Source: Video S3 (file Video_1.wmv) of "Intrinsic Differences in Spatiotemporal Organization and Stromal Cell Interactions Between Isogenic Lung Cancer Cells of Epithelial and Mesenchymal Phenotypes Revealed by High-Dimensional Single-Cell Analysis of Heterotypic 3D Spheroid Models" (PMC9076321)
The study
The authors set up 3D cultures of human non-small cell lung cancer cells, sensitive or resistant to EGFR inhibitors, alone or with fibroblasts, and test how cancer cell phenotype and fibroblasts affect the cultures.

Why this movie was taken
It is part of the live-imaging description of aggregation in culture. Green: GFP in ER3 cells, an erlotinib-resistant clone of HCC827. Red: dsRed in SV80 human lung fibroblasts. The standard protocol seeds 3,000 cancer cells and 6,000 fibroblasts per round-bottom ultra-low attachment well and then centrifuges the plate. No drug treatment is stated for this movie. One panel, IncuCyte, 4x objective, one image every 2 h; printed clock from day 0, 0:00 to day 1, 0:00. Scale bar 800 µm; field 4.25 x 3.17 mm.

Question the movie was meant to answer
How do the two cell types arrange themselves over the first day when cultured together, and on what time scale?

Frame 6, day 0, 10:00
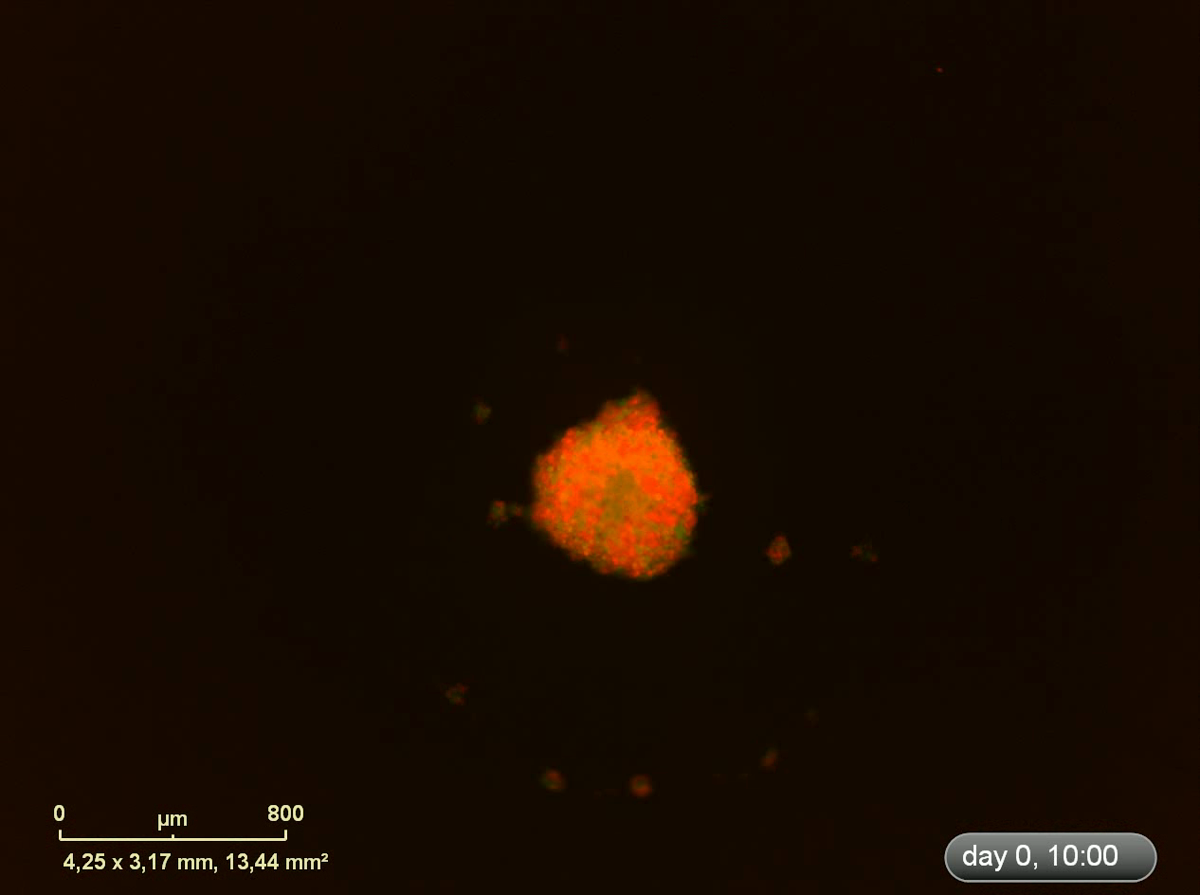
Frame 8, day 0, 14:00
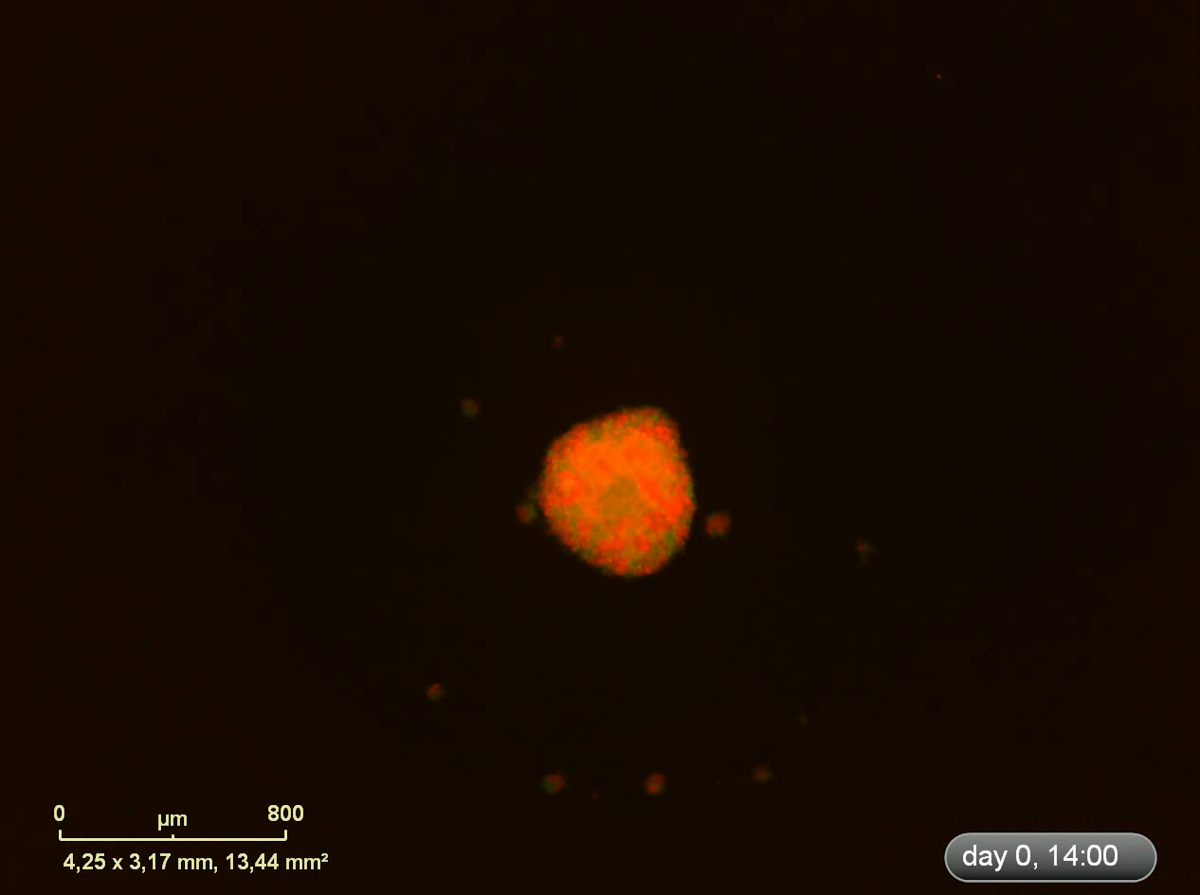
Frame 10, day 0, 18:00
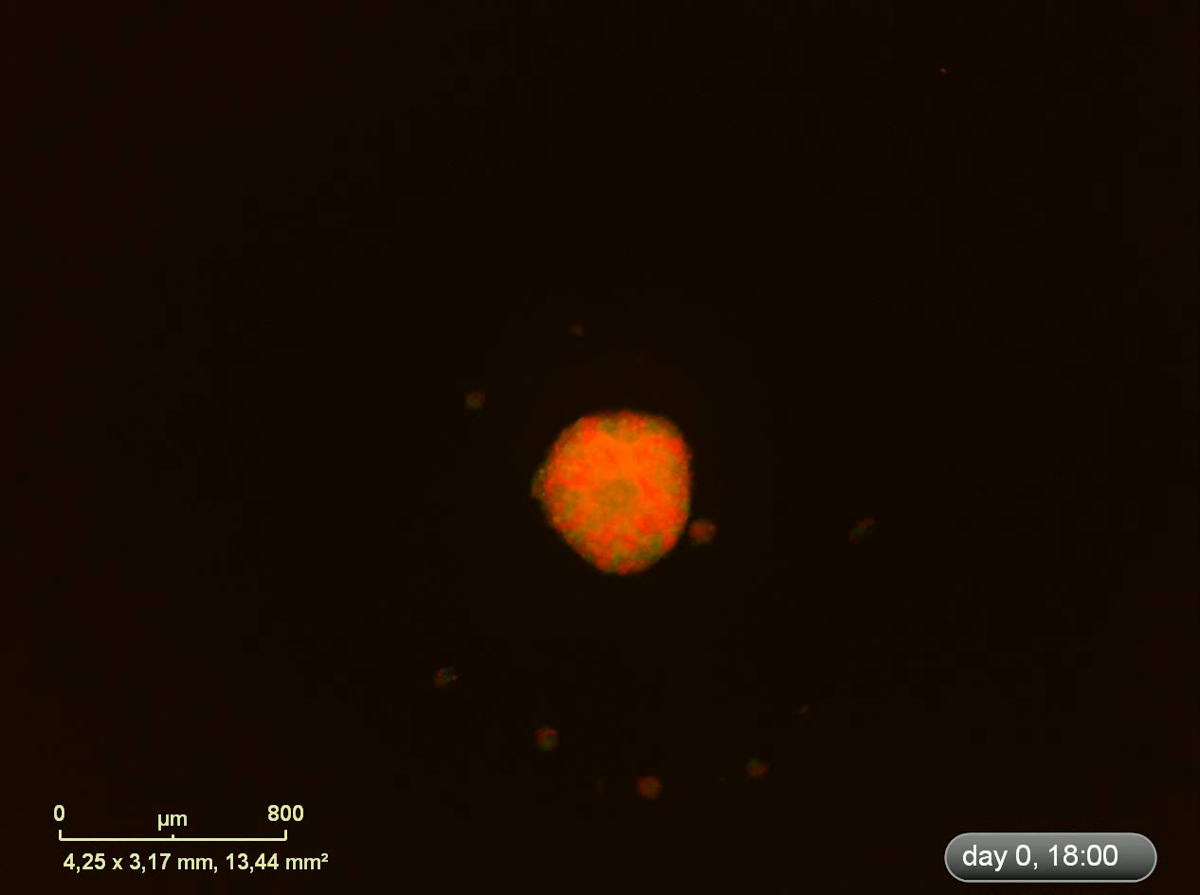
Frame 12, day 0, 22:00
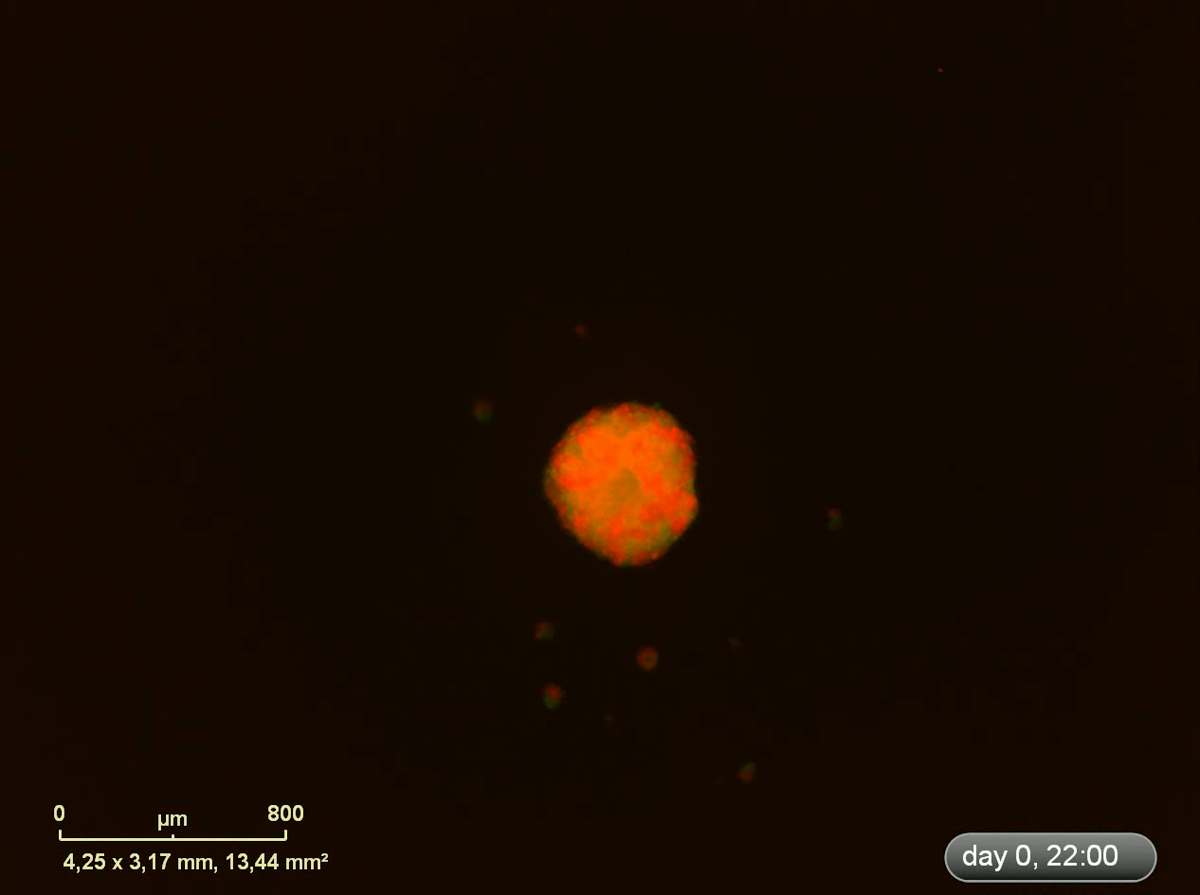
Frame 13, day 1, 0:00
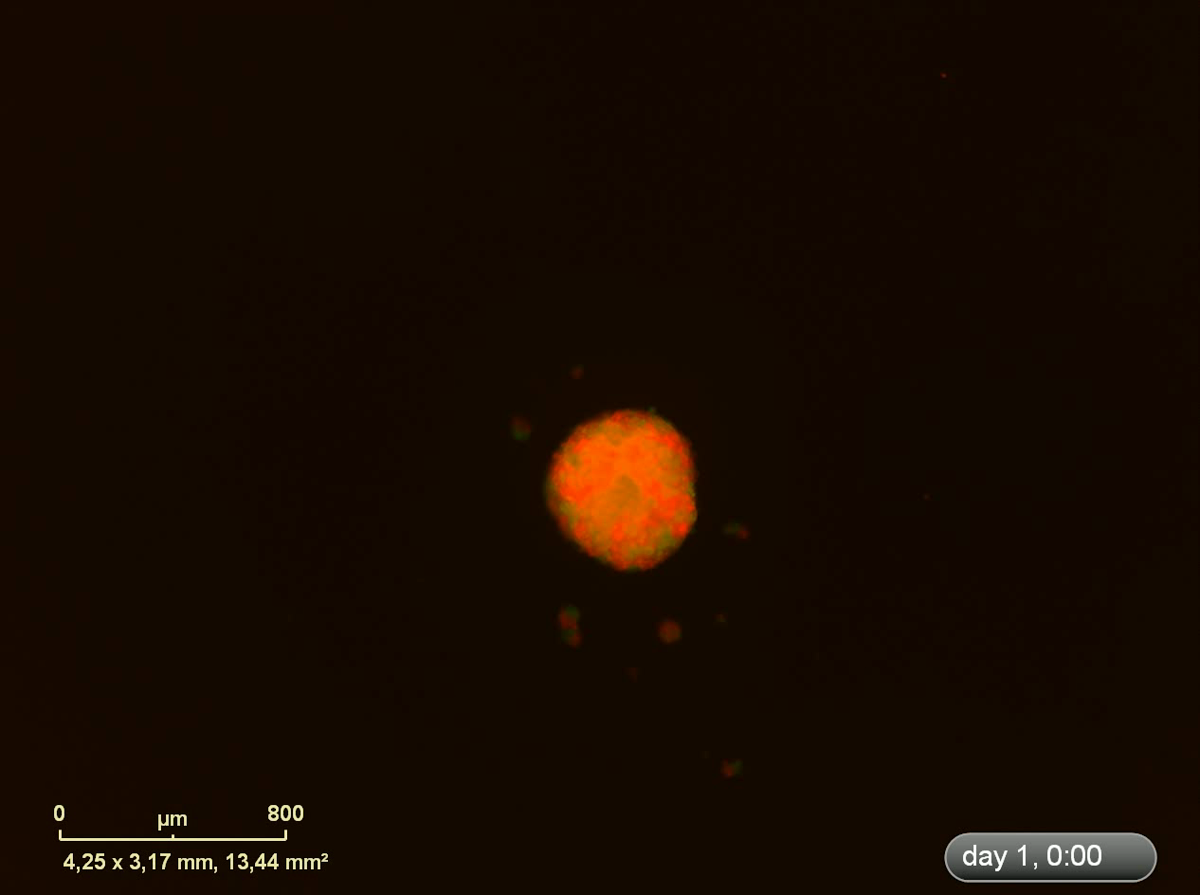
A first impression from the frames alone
Stranded clusters wait for hours as they become compact beads, then leave one at a time in abrupt inward steps. Seen: several clusters stay near the original rim for roughly 14 to 18 h with only small shifts, and change from ragged scraps into compact beads. One then appears to move close to 400 µm in a single 2 h interval (18:00 to 20:00), while a bead a few hundred micrometres away hardly moves. The traveller then covers only about 70 to 100 µm per interval. The side cluster that joined the body also rounded up before its long move. Inference: rounding may reduce contact with the floor until a cluster is released and slides or rolls downslope, so internal contraction would set the time of release. A smooth flow or a common attractant should not move one neighbour and spare another. The mechanism is not explained by the background, and it could matter for how satellites are recruited in round-bottom spheroid assays. Cluster identity across 2 h gaps is not certain.

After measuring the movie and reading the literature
Stranded cell clumps wait, then jump, regardless of roundness
Small cell clumps left on the floor of a round-bottomed well sit nearly still for hours and then jump towards the centre, but in this movie several often move in the same 2 h interval and roundness does not tell which will move, so the proposed link to rounding is not supported and the cause is untested.

As the seeded disc of cancer cells and fibroblasts contracts, a few small clumps are left near its old rim. The first reader saw them wait, round up, and leave one at a time in abrupt steps, and proposed that rounding frees them.

What cannot be tested here comes first. There are no inert beads, inhibitors or handling records, images are 2 h apart, and the wells may not share a plate. Any cause is therefore inference.

The wait and the step are seen. One bead stayed about 1,070 µm from the centre from 12 to 18 h and then moved about 410 µm within one interval, while a reference speck barely moved; a neighbour moved 28 µm. The clumps do compact.

Solitary departure is not seen, except for one side cluster at 10-12 h. Between 18 and 24 h, three, three and eight of nine objects moved more than 100 µm per interval. The eight depends on the threshold: at 150 µm it is three. Without the last interval the bunching is only borderline (p = 0.06). Two of nine objects are tiny specks with uncertain identity.

Rounding is not supported. In seven clusters, circularity was the same before large and small steps (median 0.91, AUC 0.52). One round bead waited about ten hours, another never left, and two unrounded clumps did leave. The test is small and does not exclude a weak effect. Larger clumps tended to leave first (n = 7, post hoc).

In the companion movies 3 of 6 tracked rim clumps jumped, two of two with fibroblasts alone and one of four with cancer cells alone, all at 22-24 h. So a mixture of cell types is not required. Three of four cancer-only clumps stayed, which weakens the idea of one plate-wide jolt.

The simplest account is passive slip down the curved floor: 15 of 17 large steps were mostly inward. One clump moved 210 µm outward, which slip alone does not explain. A shared trigger for the last interval, such as handling or the next-day medium addition in the Methods, is possible but unproven; background intensity gave no sign of it. Pulling by the main body cannot be separated from the slope.

Figs 2, 3 and 5 and Fig S2 show clumps in places but plot no release, and the passages read do not discuss it. Late movement of satellites to a parent in concave wells is published (PMC10419262). What is left is a small one: stepwise release, often several per interval, without a link to roundness, in one co-culture well. Five-minute imaging with inert beads and a handling log would decide the cause.

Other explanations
(1) Rounding or contraction releases clusters (first reader). For: clumps compact, and A and R were fairly round before their long moves. Against: AUC 0.52 in 7 clusters; E waits about 10 h while round, D never leaves, C and F leave unrounded. Not excluded: the test has low power and 2 h sampling. About 10%.
(2) Independent slips with no shared trigger. For: neighbours differ; R jumps alone; p = 0.06 without the last interval; 3 of 9 at 150 µm; 3 of 4 ER3 clusters stay. Against: 8 of 9 at 100 µm and 3 of 3 control jumps in the same interval. This is a form of passive slip; about 35%.
(3) Attraction or pulling by the main body. For: 15 of 17 large steps are mostly inward. Against: specks move and near neighbours do not; but body and well bottom share a direction, so it cannot be separated here. About 10%.
(4) Stage shift or mislinking. Against: the fiducial and main body move a few pixels while A moves over 110 px. Under 3% for A; appreciable for frame-13 links and specks.
(5) Larger clusters leave first. For: rho = -0.82, n = 7. Against: post hoc; AUC 0.64, p = 0.18; specks. About 15% as a contributor.
Causes can combine.

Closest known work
Nearest: PMC10419262 (opened in passages). In concave agarose microwells satellite spheroids move to a parent spheroid and attach at 10-18 h, with complete fusion by about 24 h; some stay apart to 48 h; the driving force is left for further study. Same: satellites waiting and joining late on a concave floor. Differs: second batch added to an existing spheroid, 2 mm wells; no step sizes or timing between objects in the passages read. Left as new: step-like release, several objects per interval, and no link to roundness, in one co-culture well.
PMC6023212 (opened in passages): notes gravity's influence on horizontal movement of cells in concave microwells. Differs: no stranded clusters.
PMC10315810 (opened in passages): single spheroids in 96 round-bottom wells on IncuCyte; no satellite release in the passages read.

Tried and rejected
Roundness as predictor (AUC 0.52). Strictly solitary release (3, 3, 8 of 9). Stage shift (fiducial) and bulk shift of the field at 22-24 h (mean vector 59 against mean length 164 µm). Background as a sign of medium addition: shifts of about 1 grey level or less at frame 13, larger at frame 8, uninformative. Size: suggestive only. My first version's focus on 12-24 h left out jumps at 6-8 h (2 of 7) and 10-12 h (1 of 7); now added. A check returned nothing and was rewritten as a check.

